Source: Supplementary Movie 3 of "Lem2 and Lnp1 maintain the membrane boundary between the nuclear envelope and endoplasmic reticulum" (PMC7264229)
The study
The authors work with the fission yeast Schizosaccharomyces pombe. They delete genes for two membrane proteins, Lem2 (inner nuclear membrane) and Lnp1 (endoplasmic reticulum), singly or together, and examine the nuclear envelope, the endoplasmic reticulum and the nuclear barrier in living cells.

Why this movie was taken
It shows the lem2Δ single mutant, one of a set of movies made in the same way with wild-type, other single-mutant and double-mutant cells. Green is GFP-GST-NLS, a reporter protein carrying a nuclear localization signal, used to test the nuclear barrier. Magenta is two mCherry markers in the same channel: Ish1-mCherry (nuclear envelope) and Atb2-mCherry (used to see the mitotic spindle). One panel of growing, living cells. Each frame is a maximum-intensity projection of optical sections 1 µm apart, denoised and deconvolved. One frame every 5 min; the printed clock (h:min:s) runs from 00:00:00 to 05:20:00. Scale bar 10 µm.

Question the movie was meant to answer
In cells lacking Lem2, how is the green reporter distributed between nucleus and cytoplasm over time, and does this change at any stage of growth or division?

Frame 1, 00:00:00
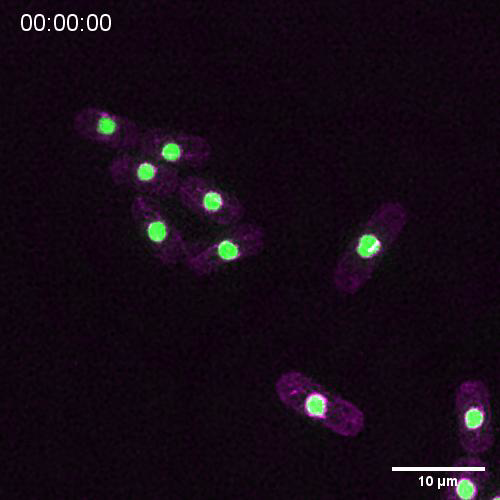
Each rod-shaped fission yeast cell keeps its genome in one nucleus, and the reporter tests whether that nucleus holds its contents. Importins carry GFP-GST-NLS in through the nuclear pores, and the GST makes it too bulky to diffuse back out quickly, so a high nuclear level means that import is outpacing leakage. *S. pombe* divides by closed mitosis: the envelope stays around the spindle while the nucleus stretches and splits, yet it must be remodelled where spindle pole bodies insert and where the daughter nuclei separate. In other work, Lem2 tethers chromatin to the envelope and helps recruit ESCRT-III machinery that seals holes. The question is whether cells without it lose the barrier, briefly or for long, and at what stage.

At the start the barrier is working without Lem2. All the clearly visible cells have a single compact, round nucleus packed with reporter, with almost none in the cytoplasm. Ish1 outlines several nuclei, while the faint mCherry in the cell bodies probably includes Atb2 tubulin. Most cells look to be in interphase. The long isolated cell, about 11 µm, has a short, bright mCherry bar at its nucleus, probably an early Atb2 spindle, and its reporter is still nuclear.

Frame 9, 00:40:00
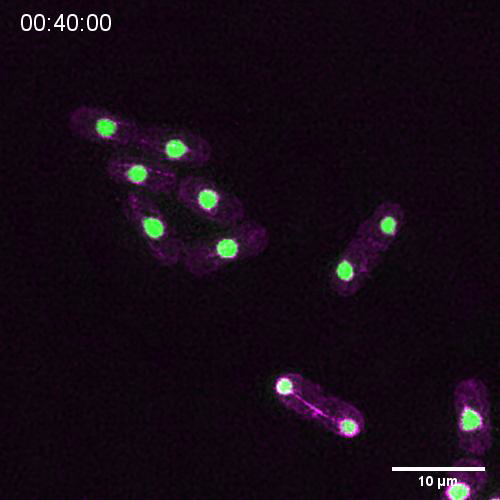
Two lem2Δ cells pass through closed mitosis, one without detectable loss and one with a brief, slight spill. The isolated cell's mCherry bar was indeed a spindle: by 5 min it spans and stretches the nucleus, and by 15 min two daughter nuclei sit about 8 µm apart, together holding as much reporter as the parent. The spindle is gone by 20 min, and mCherry gathers at the cell middle at 20–25 min, probably the post-anaphase microtubule array. The daughters then drift back to about 6.5 µm apart, their reporter still concentrated.

The second cell enters mitosis later. Its daughter nuclei separate from roughly 4 to 8 µm between 35 and 40 min, as sliding Atb2 microtubules lengthen the anaphase B spindle. At 35 min both nuclei are dimmer and the whole cytoplasm is faintly brighter, so some reporter has probably escaped just as the nucleus was pulled in two. By 40 min the cytoplasm is dark again and the nuclei are regaining signal, so import is recapturing it. The strong Ish1 rim makes these nuclei look paler still, but cannot account for reporter in the cytoplasm. The interphase nuclei keep their reporter throughout.

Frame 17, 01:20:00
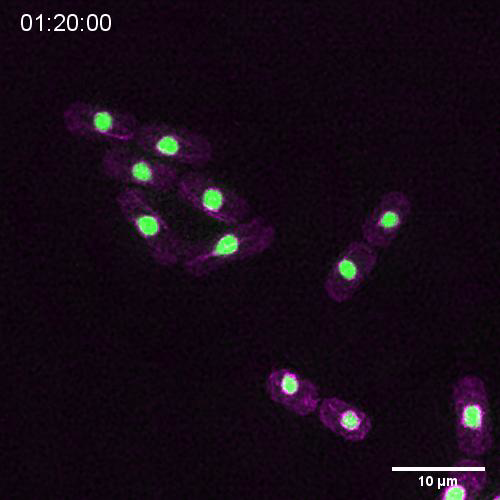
One of the second cell's daughter nuclei loses its barrier at mitotic exit and then reseals. Both daughters are full at 45 min, as the long Atb2 spindle breaks down. At 50 min, with the spindle gone, one keeps a bright Ish1 rim but has lost about two-thirds of its reporter, while its sister stays full. The cytoplasm between them brightens several-fold above its usual faint level, so this is true escape and not just masking by Ish1. The sister's fullness shows that the nuclei are already separate and that the hole is local, perhaps where the spindle pole body or the nuclear bridge had opened the envelope.

Recovery is fast: at 55 min the leaky nucleus holds most of its former reporter and the cytoplasm is dark again, and by 60 min the two nuclei nearly match. Import has outpaced leakage, presumably because the hole has closed within minutes even without Lem2.

The cell then completes division. mCherry stays at the division site until about 65 min, probably as post-anaphase microtubules, the nuclei move from about 8.5 to 5.5 µm apart, and the daughters have separated at 80 min. The earlier-dividing pair has also come apart.

Elsewhere cells stay in interphase. At 80 min one nucleus is drawn to a point along an Atb2 bundle, probably by microtubule force at its spindle pole body, yet it keeps its reporter, so deformation alone does not open the barrier.

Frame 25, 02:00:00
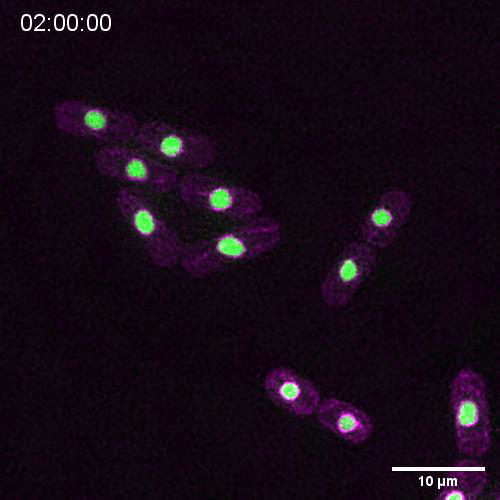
The lem2Δ cells spend this interval in interphase, growing while their nuclei stay sealed. Cells lengthen by roughly 0.5–1 µm in 40 min as they add wall and membrane at their tips, and no clearly visible cell forms a mitotic spindle. The two most recent daughters grow less and keep concentrated reporter inside a bright Ish1 rim. The one that leaked at 50 min stays somewhat dimmer than its sister but does not spill again, so it has probably resealed with a slightly smaller stock.

The nucleus that was drawn to a point rounds up by 85 min, becomes angular again at 100 min, then recovers within 5 min and is oval at 120 min. Faint Atb2 bundles run along this cell, so transient microtubule pushing or pulling probably causes the deformation, and the envelope springs back without a visible spill. Reporter stays nuclear and the cytoplasm dark in every cell, so ordinary growth and nuclear movement do not visibly open the barrier without Lem2. This cell is now about 11 µm long, close to the isolated cell's length at mitotic entry, making it a likely next test.

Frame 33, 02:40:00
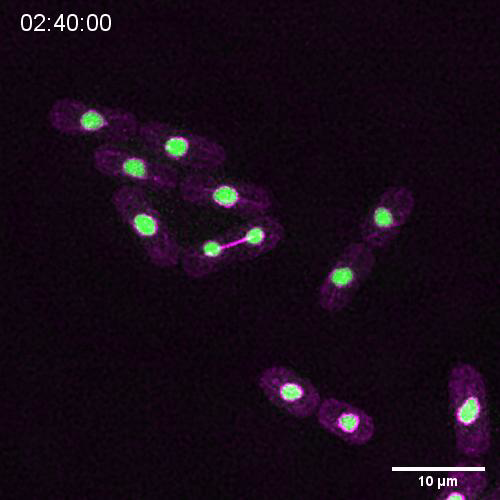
The predicted cell now enters closed mitosis and divides its nucleus without visibly losing the barrier. A short mCherry streak at its nucleus by 25 min into this interval is probably the early Atb2 spindle. Ten minutes later the spindle, about 3 µm long, spans a nucleus still full of reporter. Within 5 min more, anaphase B sliding has driven the daughters about 5 µm apart, and the spindle has swung from oblique into line with the cell axis.

Both daughters are small but packed with reporter, and the cytoplasm stays dark. The envelope therefore holds large molecules here even while it is stretched around the spindle without Lem2, though a brief or small leak could escape 5-min sampling. At the same stage the second cell dimmed in both nuclei and its cytoplasm brightened, so early-anaphase leakage varies from cell to cell. The more serious loss came after that cell's spindle disassembled, so that step is still to come for these daughters.

The other clearly visible cells remain in interphase with reporter-filled nuclei, despite passing Atb2 bundles.

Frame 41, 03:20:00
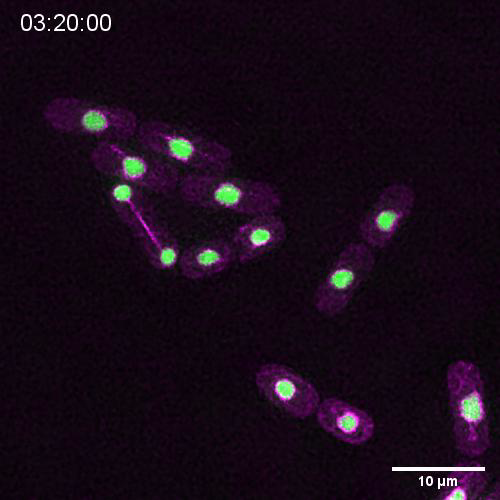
The lem2Δ cell that was in anaphase completes spindle disassembly and nuclear separation, the step at which the second cell leaked, with its barrier apparently intact. Its spindle pushes the daughter nuclei from about 5 to 8.6 µm apart in 5 min and is gone by 02:50, with the nuclei about 9 µm apart. A short mCherry bundle then appears mid-cell at 02:55–03:00, probably the post-anaphase microtubule array, and by 03:15–03:20 two separate daughter cells are visible. Their nuclei enlarge and move back to about 6 µm apart, still full of reporter, so no delayed loss follows.

A neighbour repeats the sequence. An mCherry spot, probably the start of the spindle, marks its nucleus at 03:00, and a short Atb2 spindle crosses it at 03:05. Its daughters are about 5 µm apart at 03:15 and 8.4 µm at 03:20, a similar anaphase B speed of roughly 0.7 µm/min, and both remain bright against dark cytoplasm.

Elsewhere, nuclei briefly drawn to points beside Atb2 bundles also keep their reporter. Sealing without Lem2 therefore succeeds in some divisions and fails briefly in others, perhaps because a backup such as Lnp1 usually suffices, and leaks shorter than 5 min could still be missed.

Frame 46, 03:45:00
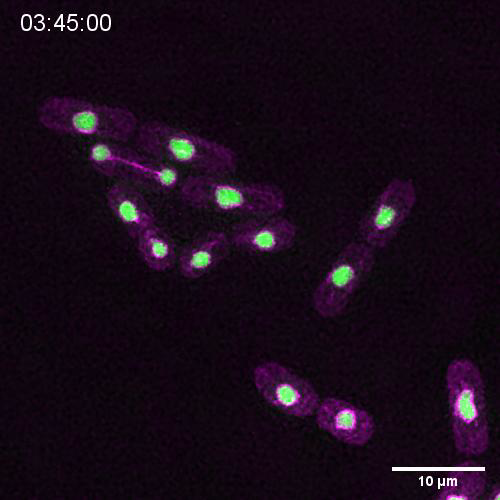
One daughter nucleus abruptly loses its barrier in late anaphase, then regains it. At 03:25, with the Atb2 spindle bowed but still continuous, one nucleus of the dividing pair has lost more than half of its reporter although its Ish1 rim persists, while its sister stays full. The nuclei must therefore already be separate compartments, and the leaking one probably has a local hole. The strained spindle may open one where it ends in the envelope, since a mitotic hole at the spindle pole body is known in *S. pombe* (PMC13169360), or the hole may lie where the nuclear bridge parted. The cytoplasm brightens faintly at most, as expected if a small nucleus's contents are diluted through it or taken up by the sister.

Reporter partly returns by 03:30 and more by 03:35, though that nucleus remains slightly weaker at 03:45. Import is probably outpacing leakage again as the hole closes. This repeats the one-sided loss and quick recovery seen at 50 min, so sealing without Lem2 is error-prone but recoverable.

The neighbouring cell assembles a spindle from 03:30 and separates its nuclei from about 4.6 to 7.6 µm between 03:40 and 03:45. Both look somewhat pale, but together they hold the parent's reporter, so its mitotic exit is the next test.

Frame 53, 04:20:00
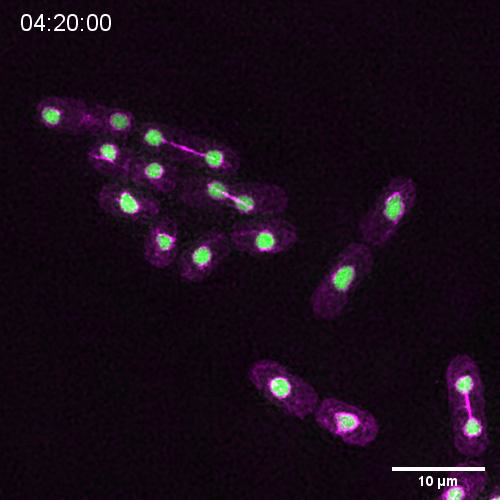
The lem2Δ cells enter a wave of mitoses, and one division shows reporter shifting from one daughter nucleus to the other. The pair under test passes: its spindle is gone by 03:50, and its nuclei enlarge and move back from nearly 8 to 5.3 µm apart with no emptying, so its paleness in anaphase did not lead to a major leak.

The next cell does less well. A spindle crosses its reporter-filled nucleus at 03:55, and at 04:00 the two forming daughters are equally bright. As the spindle lengthens, one falls behind at 04:05, and by 04:15, after the nuclei have been about 8.5 µm apart, it is clearly dimmer while its sister has brightened. It remains dimmer at 04:20. Equal daughters at 04:00 argue against unequal partitioning. Because the two nuclei together hold nearly the same amount throughout, one is probably leaking slowly while the other imports what escapes. This is milder than the earlier sudden losses, and the cytoplasm stays dark.

By 04:20 three more cells are in anaphase, their nuclei about 7, 5 and 3 µm apart and still holding reporter. Interphase nuclei also stay filled, so barrier failure looks occasional, nucleus-specific and confined to anaphase and mitotic exit.

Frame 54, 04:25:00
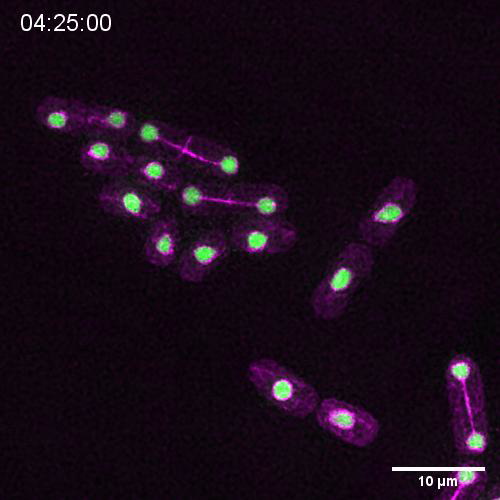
Three lem2Δ cells drive anaphase B almost to completion, and their envelopes still hold the reporter. Sliding Atb2 microtubules push the daughter nuclei from about 7 to 9.3 µm, 3 to 8 µm and 5 to 8 µm apart. The cell that started with the shortest spindle moves fastest, at about 1 µm/min, while the most advanced has slowed to about 0.5 µm/min, probably as it nears full length and its nuclei reach the cell ends. A fourth cell, partly out of view, also shows a nucleus on a spindle-like bundle.

The most advanced cell has mCherry crossing its middle while its spindle persists, probably the first post-anaphase microtubules, so it is about to exit mitosis. Its daughters are equally full. In the cell with the fastest spindle, one daughter looks slightly paler, which is not yet evidence of a leak.

The earlier dim daughter remains dimmer than its sister, so recovery is slow, if there was a leak. Interphase nuclei stay filled even when angular.

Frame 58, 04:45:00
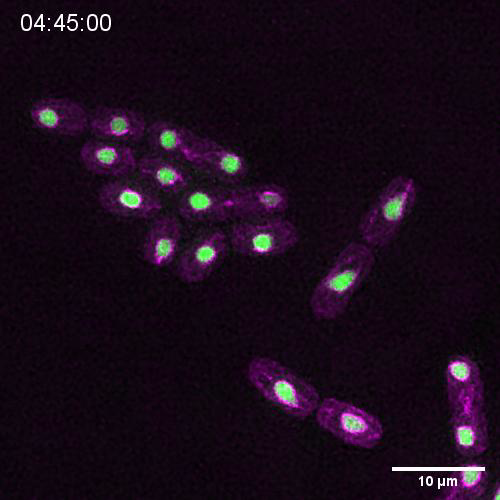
Another severe, one-sided barrier failure occurs in the cell with the fastest spindle, and its sister nucleus seems to collect part of the lost reporter. By 04:30, with the Atb2 spindle bowed but continuous and the nuclei nearly 10 µm apart, one daughter has lost about half of its reporter inside its Ish1 rim. It is almost empty at 04:35, after the spindle disappears. Leakage can therefore begin in late anaphase, while a long spindle is still bending against the nuclei, as at 03:25. The failing nucleus was the slightly brighter of the two at 04:25, so its sister's paleness then was no warning of a leak.

The sister brightens by at least 40% between 04:30 and 04:35, gaining roughly half of what its partner lost. Until the septum closes, both nuclei share cytoplasm, so the intact one probably imports what its partner spills, helping keep the cytoplasm dark. The leaky nucleus has refilled only slightly by 04:45, much less than the nuclei that leaked at 00:50 and 03:25. The earlier dim daughter, now in a separated cell, may likewise be short of reporter rather than still holed.

The other two followed anaphase cells lose their spindles by 04:30–04:35, and their nuclei move inward to about 7 µm apart, still filled.

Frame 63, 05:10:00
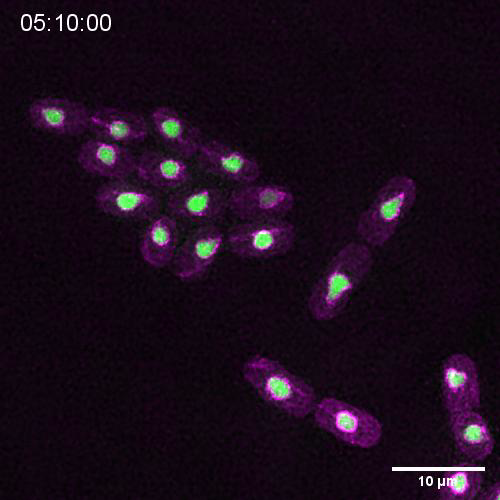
The lem2Δ cells finish dividing, and the badly leaking daughter fails to restock. Its nucleus keeps a continuous Ish1 rim and expands slightly, but its reporter stays far below its sister's at 05:10, more than half an hour after emptying. mCherry at the division site fades by about 05:00 and the two daughters come apart, so they probably no longer share cytoplasm. Because its cytoplasm looks dark, the likeliest reading is that the hole has closed enough to hold what remains, and that the sister captured most of the common stock, leaving only new synthesis to refill it. A small continuing leak, or weak import, cannot be excluded.

Microtubule force does not obviously reopen this nucleus: drawn out along a bundle at 04:55, it rounds again without further loss.

The other two dividing pairs also separate with reporter-filled nuclei, so neither shows a delayed leak. No new anaphase appears, and interphase nuclei distorted beside Atb2 bundles stay filled, again placing the failure at mitotic exit.

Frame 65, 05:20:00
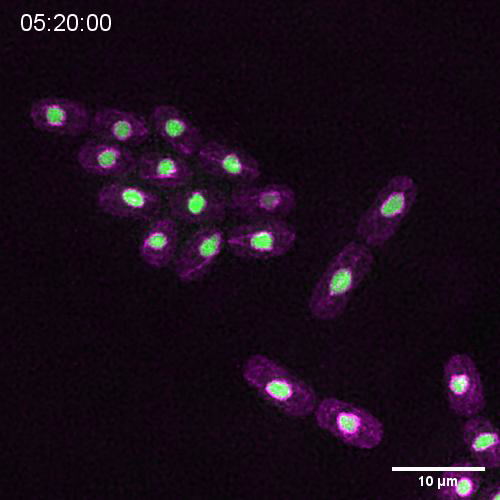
The lem2Δ cells end the movie in interphase, and the daughter that leaked most still has not restocked. Its nucleus stays far dimmer than its sister's, which remains among the brightest in the group, 45 min after the emptying at 04:35. Its Ish1 rim persists and its cytoplasm is dark, so a resealed nucleus short of reporter remains likelier than a wide-open hole, though a small leak or weak import is still possible.

Elsewhere the barrier holds under load: nuclei drawn to points beside Atb2 bundles round up within 5–10 min and stay filled. At the edge of the field, two daughters hinge apart, probably as the septum is digested, with reporter still nuclear.

Over the movie, reporter was nuclear throughout interphase, and about nine followed divisions gave three clear one-sided losses, at 00:50, 03:25 and 04:30–04:35, and one milder dimming, all between anaphase and mitotic exit. The first of these cells also spilled slightly from both nuclei earlier in anaphase. Two badly leaking nuclei refilled within about 10 min and one did not. Lem2 therefore probably makes mitotic sealing reliable rather than being strictly required, though brief leaks could escape sampling.

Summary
Fission yeast keeps its nuclear envelope through mitosis, so importins can hold GFP-GST-NLS inside only while that envelope stays sealed. In these lem2Δ cells, interphase nuclei stay packed with reporter, even when drawn to points beside Atb2 bundles. In about nine followed divisions, Atb2 spindles push the daughter nuclei to roughly 8–10 µm apart, and in five of them no loss is detected.

The weak point lies between anaphase and mitotic exit. At 00:50, just after spindle breakdown, one daughter loses about two-thirds of its reporter while the cytoplasm visibly brightens, and it largely refills within 5–10 min. The same cell had spilled slightly from both nuclei at 00:35. At 03:25 a second daughter loses more than half, beside a bowed but continuous spindle, and largely refills by 03:35. A third dims at 04:30 and is almost empty at 04:35, while its sister brightens; it is still far dimmer at 05:20. A fourth fades mildly from 04:05. The persistent Ish1 rims and full sisters argue against wholesale envelope loss, so local holes that fail to seal promptly are likely. Refilling probably requires both resealing and available reporter.

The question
Without Lem2 the reporter is strongly nuclear for most of the time, including all visible interphase and most of mitosis. The distribution changes in a minority of divisions, from anaphase to mitotic exit, and usually in one daughter. The movie answers this well for large leaks. The losses at 00:50, 03:25 and 04:30–04:35 are clear. The dimming from 04:05 is milder, but the daughters were equal at 04:00, so unequal partitioning is unlikely. The cytoplasm brightens clearly only at 00:50 and faintly at 00:35; elsewhere dilution and re-import by the sister probably hide the spill. In the companion wild-type movie, at least five divisions show no such emptying, which points to the loss of Lem2. Five-minute sampling can miss brief leaks, events are few, and bright nuclei are clipped in the display, so small losses are hard to see.

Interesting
1. One sister gains as the other loses. At 04:30–04:35 the intact nucleus brightens by at least 40%, and from 04:00 to 04:15 a milder case shows one nucleus fading and the other brightening with a nearly constant sum. The two probably compete for reporter until cytokinesis. I am fairly sure, from two cases. Photoconverting one nucleus's reporter would test it.

2. Interphase nuclei withstand being drawn out, although mitotic nuclei sometimes leak, twice beside a long, bowed spindle. Failure may therefore need a mitotic hole plus strain; in other work ESCRT-linked proteins gather at a hole at the spindle pole body (PMC13169360). The companion movie of cells lacking Cmp7, the ESCRT partner of Lem2, also shows daughter nuclei that turn dim after division beside full sisters, which fits failed ESCRT sealing. I am fairly sure of the contrast, less of the site. Faster imaging with spindle pole body, pore and ESCRT-III markers could locate the hole.

3. The cells cycle slowly. Daughters of the first two divisions, before 01:20, have not divided again by 05:20. A wild-type pair already finishing mitosis at 00:00 in the companion movie has not divided again by 05:20 either, so medium or light is a likelier cause than loss of Lem2. Imaging both strains with less light would test it.

